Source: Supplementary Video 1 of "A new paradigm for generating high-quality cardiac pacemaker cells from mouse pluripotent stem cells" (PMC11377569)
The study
The authors put EGFP at the Shox2 gene and mCherry at the Hcn4 gene, two pacemaker cell markers, in E14TG2a mouse embryonic stem cells. They differentiate the cells in culture with a stepwise protocol of growth factors and small molecules (the FSK method), sort them by fluorescence and test their properties.

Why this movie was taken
It is part of the basic description of the sorted cells. It shows living cells positive for both reporters (SHOX2+; HCN4+), from day 13 of differentiation. The image is transmitted light (it looks like phase contrast); the reporter fluorescence is not shown, so colours report no marker. One panel is shown at a time. A date and clock are printed at top right, 01:06:05.80 in the first frame and 01:29:19.10 in the last. These two frames show different cell arrangements, so the file is probably several clips joined, with jumps in the clock. Frame interval, magnification and scale are not stated.

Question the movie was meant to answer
What shapes do the sorted cells have, and what physiological activity, if any, can be seen in them?

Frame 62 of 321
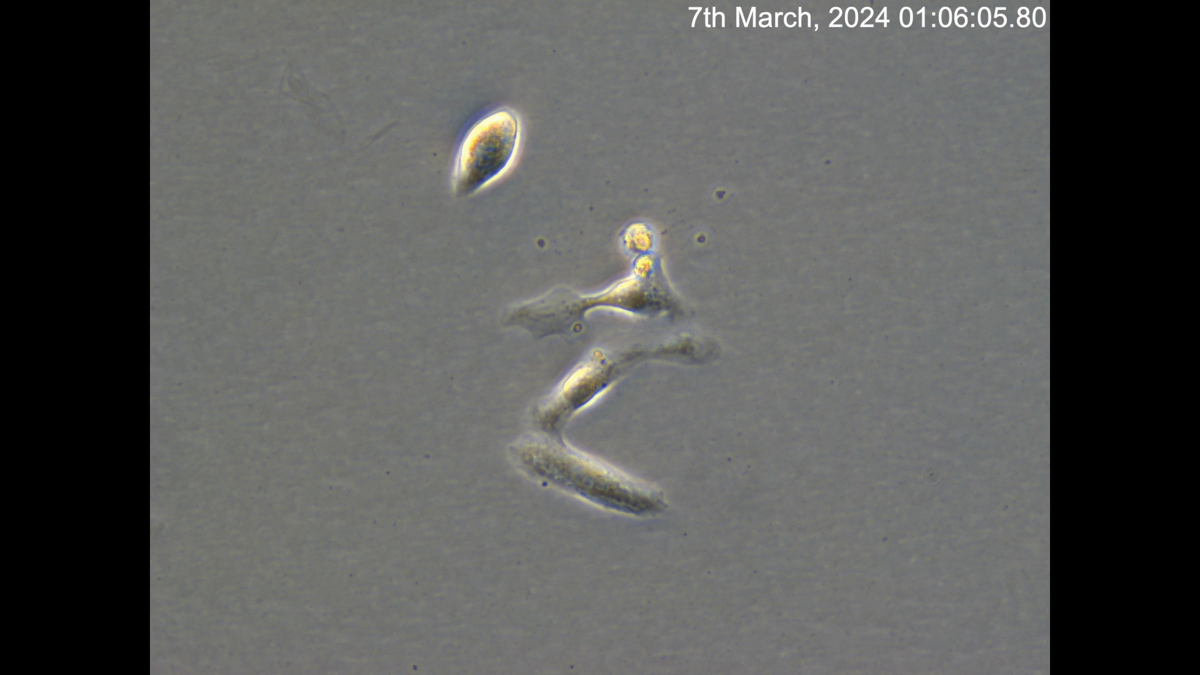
These are mouse stem-cell derivatives sorted for activity at two pacemaker genes, now sparse enough for single cells to be judged. In the sinoatrial node, SHOX2 holds back the working-muscle programme, partly by restraining Nkx2-5, while HCN4 channels carry an inward current after each beat. Together with calcium released from the sarcoplasmic reticulum and L-type calcium channels, that current drives the membrane back to threshold, so the cell fires without a nerve or neighbour. Each action potential raises calcium, and the cell's sparse myofibrils can shorten. With no fluorescence or voltage shown, such movement would be the only readout of firing here.

The cells are attached and differ in shape. One isolated cell is a compact, thick spindle, its strong halo reflecting that thickness. Another has drawn out a narrow neck ending in a thin, spread lamella, and below it a long cell with a swollen middle meets a broad, elongated neighbour. Spindle, elongated and branched forms are also described in native nodal cells, but shape alone does not prove identity. The touching pair could be electrically coupled, though junctions cannot be seen. Two small round bodies on the necked cell are probably dying or poorly attached cells. One frame cannot show whether any cell beats.

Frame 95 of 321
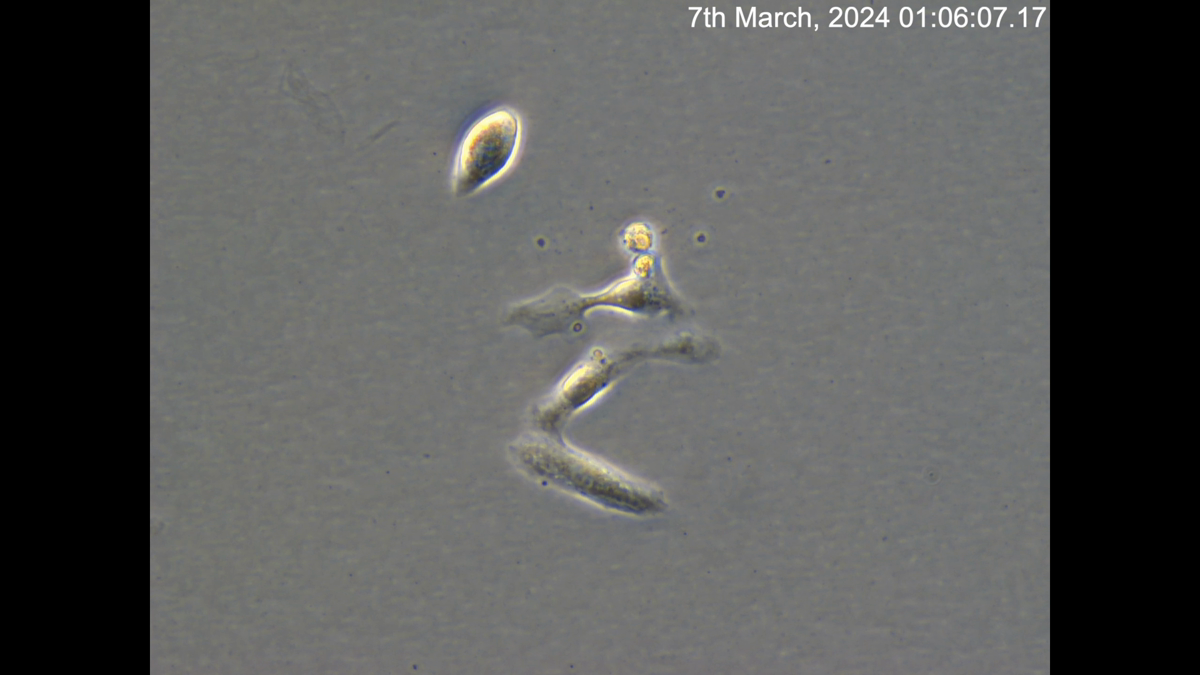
Two of these sorted cells are beating. Over this 1.4 s the isolated compact spindle twitches four times, at about 06.13, 06.34, 06.59 and 07.13 s on the clock: its granular contents and blunt end jerk by roughly 1% of its length while the pointed end barely moves, and the cell returns to its former shape within about 0.1 s. The broad member of the touching pair is just relaxing at the start, then twitches at about 06.26, 06.59 and 06.92 s, its granules jerking for about 0.1 s and returning. Loose particles make no such jumps; the slow creep of the whole field is shared by debris and is not cell movement.

Repeated shortening and relaxation needs working myofibrils driven by repeated calcium rises. The spindle touches no visible neighbour and no pacing is described, so it is probably pacing itself. Most of its beats fall at different moments from the broad cell's, so the two are not following one shared drive. The necked cell and the long cell with the swollen middle show no twitch. The steady lamella and cell ends fit firm adhesion, which would also keep these twitches small.

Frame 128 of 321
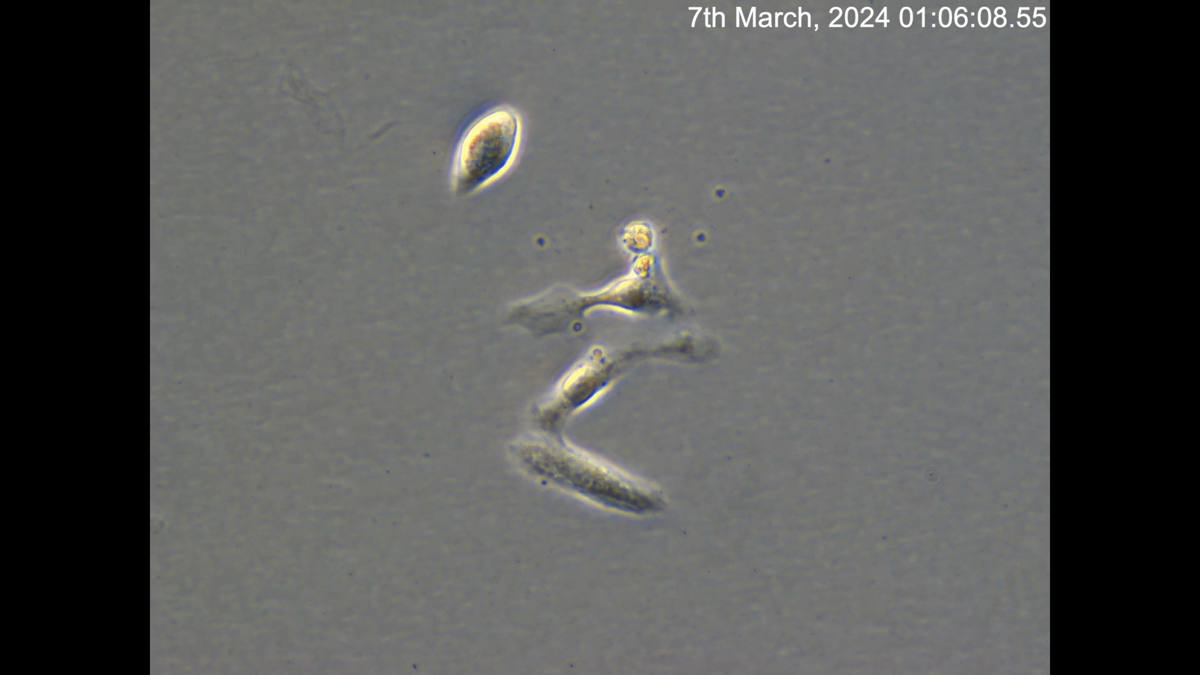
The spindle and the broad cell keep beating, and the necked cell now contracts once. The spindle twitches at about 07.59, 08.22 and 08.38 s, so the pause between its beats ranges from about 0.6 s down to 0.2 s. The broad cell twitches at about 07.34 and 08.22 s, with a fainter movement between them near 07.8 s; in the strong beat at 07.34 s, granules on either side draw toward mid-cell and return. At about 07.92 s the necked cell's body and the inner edge of its neck pull toward each other, peak within 0.1 s and relax over another 0.1 s, while its lamella stays put. That looks like a single slow twitch.

These cells carry the same two reporters but differ in rhythm: one fairly regular, one irregular, one contracting once. Isolated rabbit nodal cells vary by only about 5% from beat to beat (PMC3695077), so the spindle's swings are wide. Unsteady calcium release or a weak diastolic current could produce them, though neither is measured and the coarse sampling of the file blurs each interval by perhaps 0.1 s. The long cell shows no twitch of its own even when its broad partner beats.

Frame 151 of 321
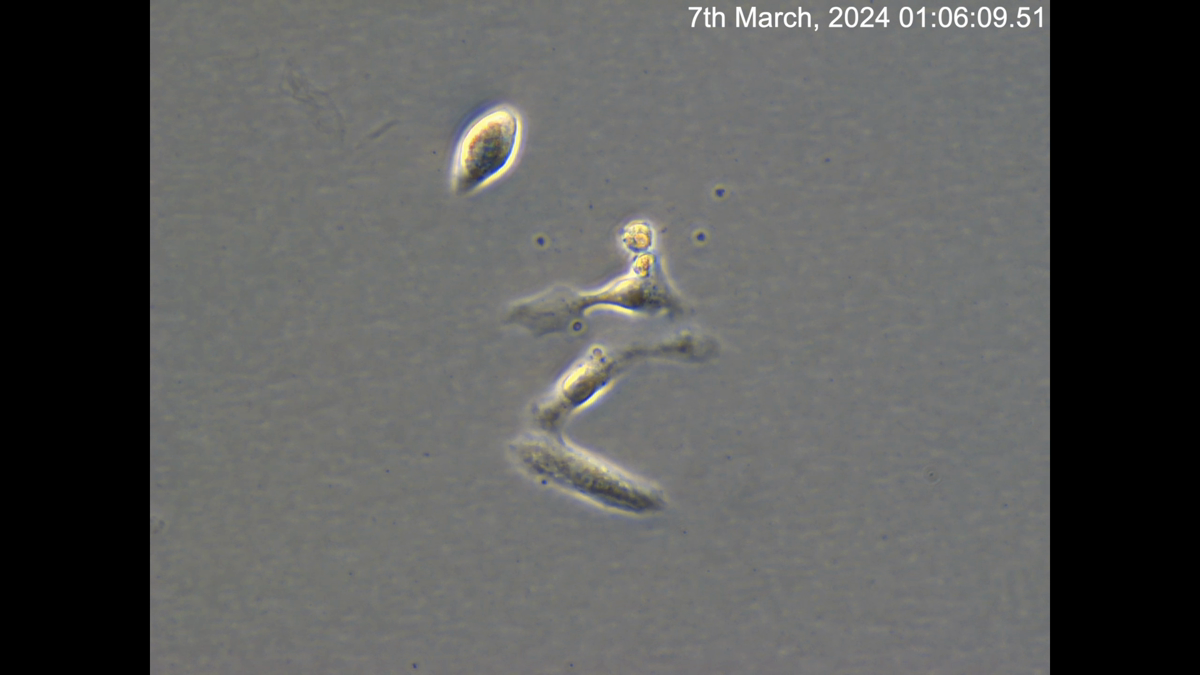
The spindle and the broad cell go on beating over this last second of the first field. The spindle twitches at about 08.80 and 09.22 s, and the broad cell strongly at about 08.95 s after a fainter movement near 08.6 s. The necked cell does not repeat its contraction, and the long cell with the swollen middle shows only small jitter that the attached round bodies share.

Over the 3.7 s of this field the spindle has made about nine twitches and the broad cell seven or eight, roughly two and a half per second each. Their beats coincide only now and then, as expected of independent pacemakers. In rabbit nodal cells, cycle lengths of about 0.36 to 0.5 s are typical (PMC3695077, PMC9730041), so the average pace here is plausible for nodal-like cells, although shortening alone cannot show that HCN current sets it. The quiet long cell touches a beating neighbour without visibly following it. Poor electrical coupling, few myofibrils or firm adhesion could each explain that.

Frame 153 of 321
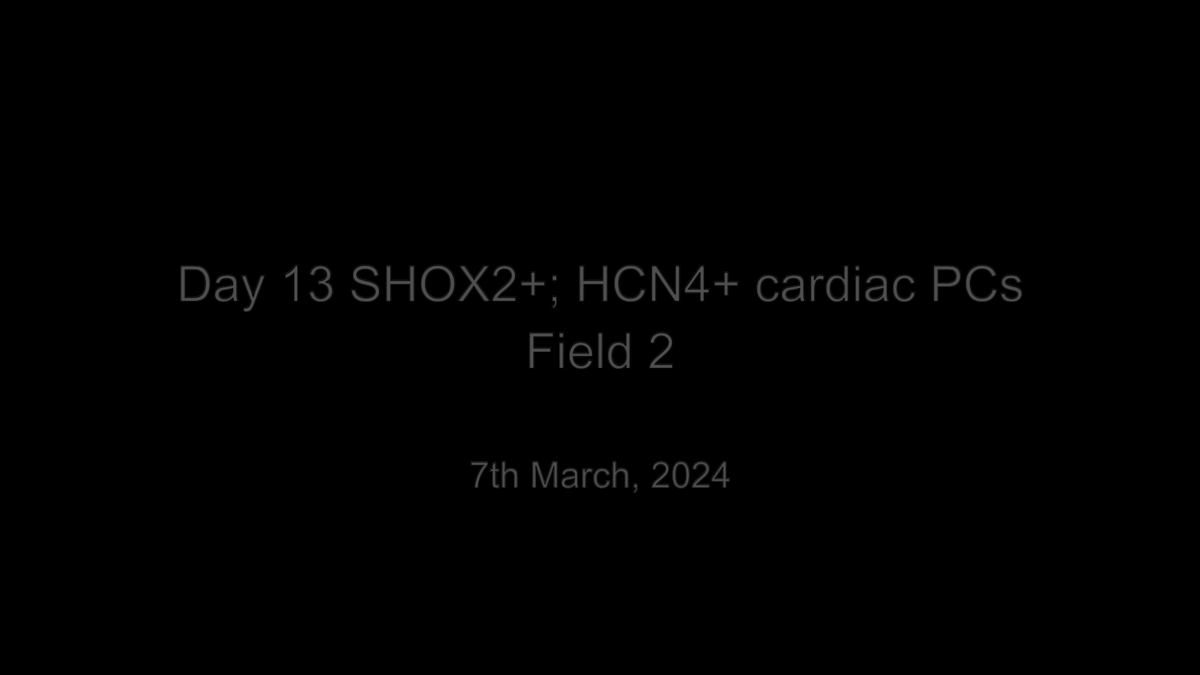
The first group of cells leaves view with beating established in the spindle and the broad cell and a single contraction seen in the necked cell; the title card now introduces a second field of day 13 SHOX2+; HCN4+ cells. No cell is visible here, so this interval adds nothing about firing or contraction. The cells that come next should be read as other members of the sorted population, not as the spindle, necked cell and touching pair at a later time; any difference in shape or movement will be variation between cells, not a response.

That variation is worth watching for. Sorting selects cells with both reporters on, which indicates activity at the *Shox2* and *Hcn4* genes, but does not guarantee equal channel density, calcium handling or myofibril content. The first field already mixes beating and quiet cells. A second field can test whether that mixture is general or particular to those few cells.

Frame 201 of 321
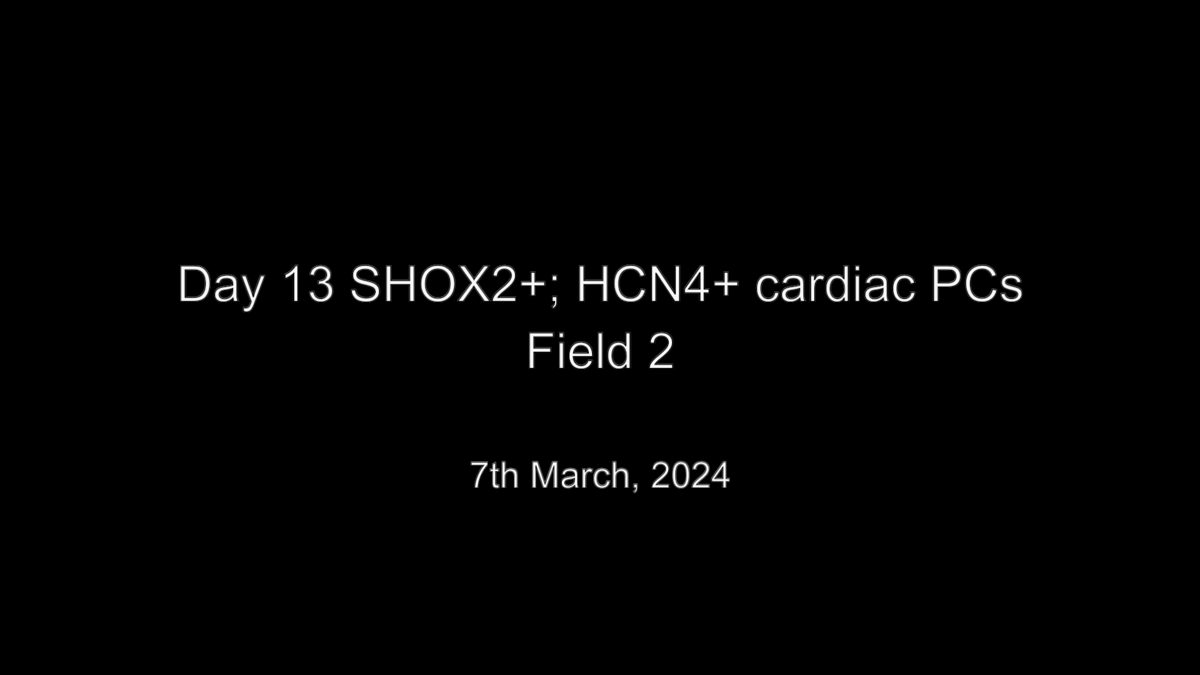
No cell is in view during this interval; the title card for the second field simply stays up, so the evidence stands where the first field left it: two cells beating repeatedly, one contracting once and one with no visible twitch. The card does settle one point: the coming cells share the day 13 stage and the SHOX2+; HCN4+ gate with the first group, so neither a later stage nor a different sorted class would explain a difference between the fields. Local conditions still could, such as how firmly a cell grips the dish or whether it touches a neighbour.

The useful test in the next field is again a cell that shortens and relaxes back to the same outline, more than once, while debris and neighbouring cells stay still. That would indicate working myofibrils driven by repeated calcium rises, and, in an isolated cell with no pacing, would point to automaticity.

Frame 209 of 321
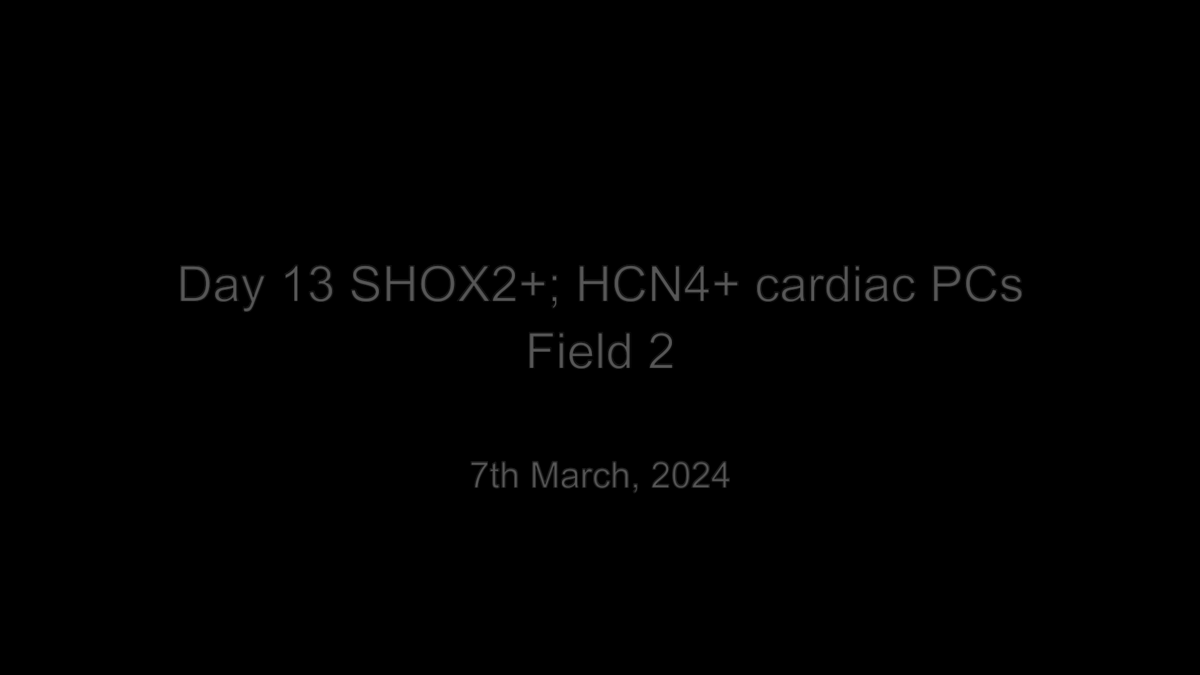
The sorted cells are still out of view while the second field's title fades, so this interval adds no evidence about their shape, firing or contraction. The dimming belongs to the title card and reports nothing about the cells.

When the second group appears, its resting shapes should be judged before its movement. A cell held between two firm attachments may develop force with its ends fixed, so a weak beat would probably show first as a small shift or thickening of the cell body, or of granules within it, and only later, if at all, as shortening of the whole cell. The first field behaved this way: the spindle's contents and blunt end moved by about 1% of its length while its pointed end stayed almost still.

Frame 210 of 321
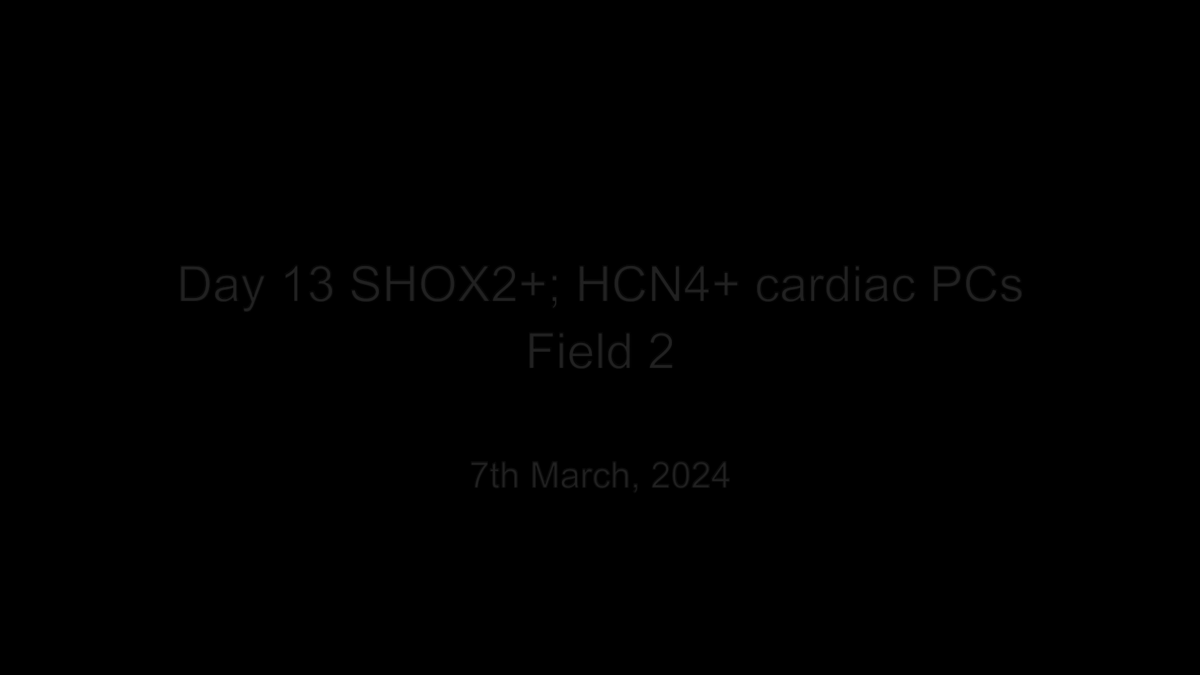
The second group of sorted cells is still not in view; only the title card has faded further, so this single-frame step says nothing about their shape, firing or contraction. The evidence remains what the first field gave: attached, varied cells, some of them beating about two and a half times a second.

When the new cells appear, their rhythm will matter as much as any movement. If two cells that do not touch shorten at their own separate rates, each is probably pacing itself. If touching cells shorten together, gap-junction coupling or a mechanical pull from one beating neighbour could explain it, and the follower need not be a pacemaker.

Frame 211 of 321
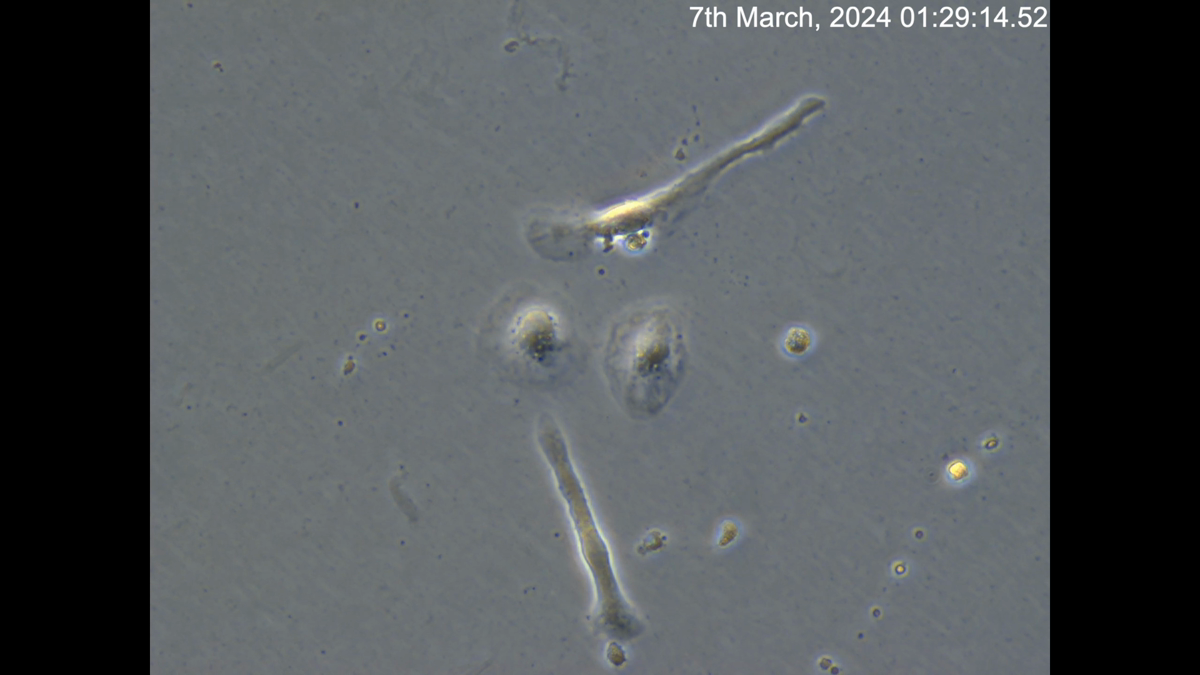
The second group of sorted cells is now in view, and it widens the range of shapes within this one reporter class. Two cells are strongly elongated: one is a slender rod with a flared foot, and the other has a thick, bright body between a long tapering process and a thin lamella. Two others have spread almost all round, leaving a thick, granular centre within a thin skirt. Elongated and spindle forms recall native nodal cells, but the spread form may simply reflect adhesion to a flat dish, and neither proves pacemaker identity. The small round bodies are probably dead cells or fragments.

These shapes suggest where force would show. The elongated cells are probably held mainly at their ends, whereas granules in the spread cells' centres could shift while their rims stay fixed. The main cells look separate, though the two skirts lie too close to exclude thin contact. One view cannot show beating.

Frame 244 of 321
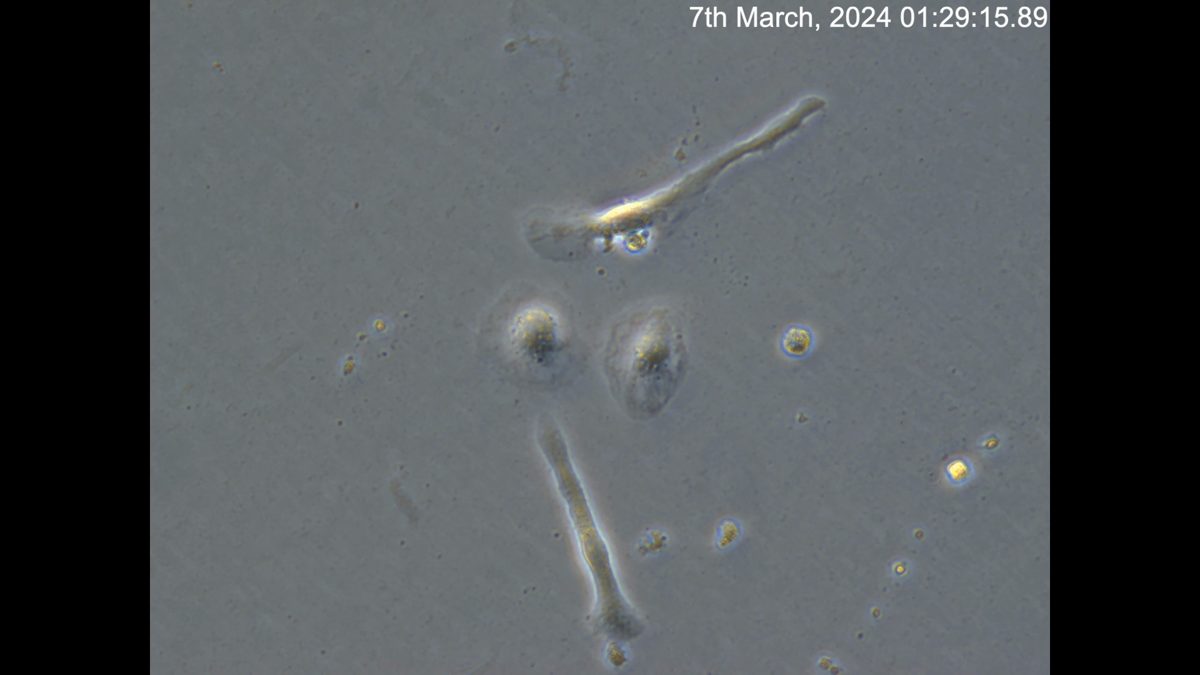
The two elongated cells of the second group are beating, each in its own rhythm. Over this 1.4 s the slender rod twitches at about 14.6, 15.2 and 15.5 s on the clock: it thickens along much of its length for 0.1 to 0.2 s, then returns, while both ends and the flared foot hold their places. Thickening with the ends fixed is what a cell of nearly constant volume should do when it shortens slightly against firm attachments. The process-bearing cell moves at about 14.85, 15.35 and 15.5 s, its bright body shifting sideways and back. Only the last of these coincides with a rod beat.

The two cells do not touch, so their separate timing points to each pacing itself. The two spread cells, where force might show as granules drawn inward, show no twitch; their slight changes of contrast are shared by loose debris. Activity therefore differs between neighbours in one dish. A flat cell gripping all round its rim may hide its force, or may not be firing.

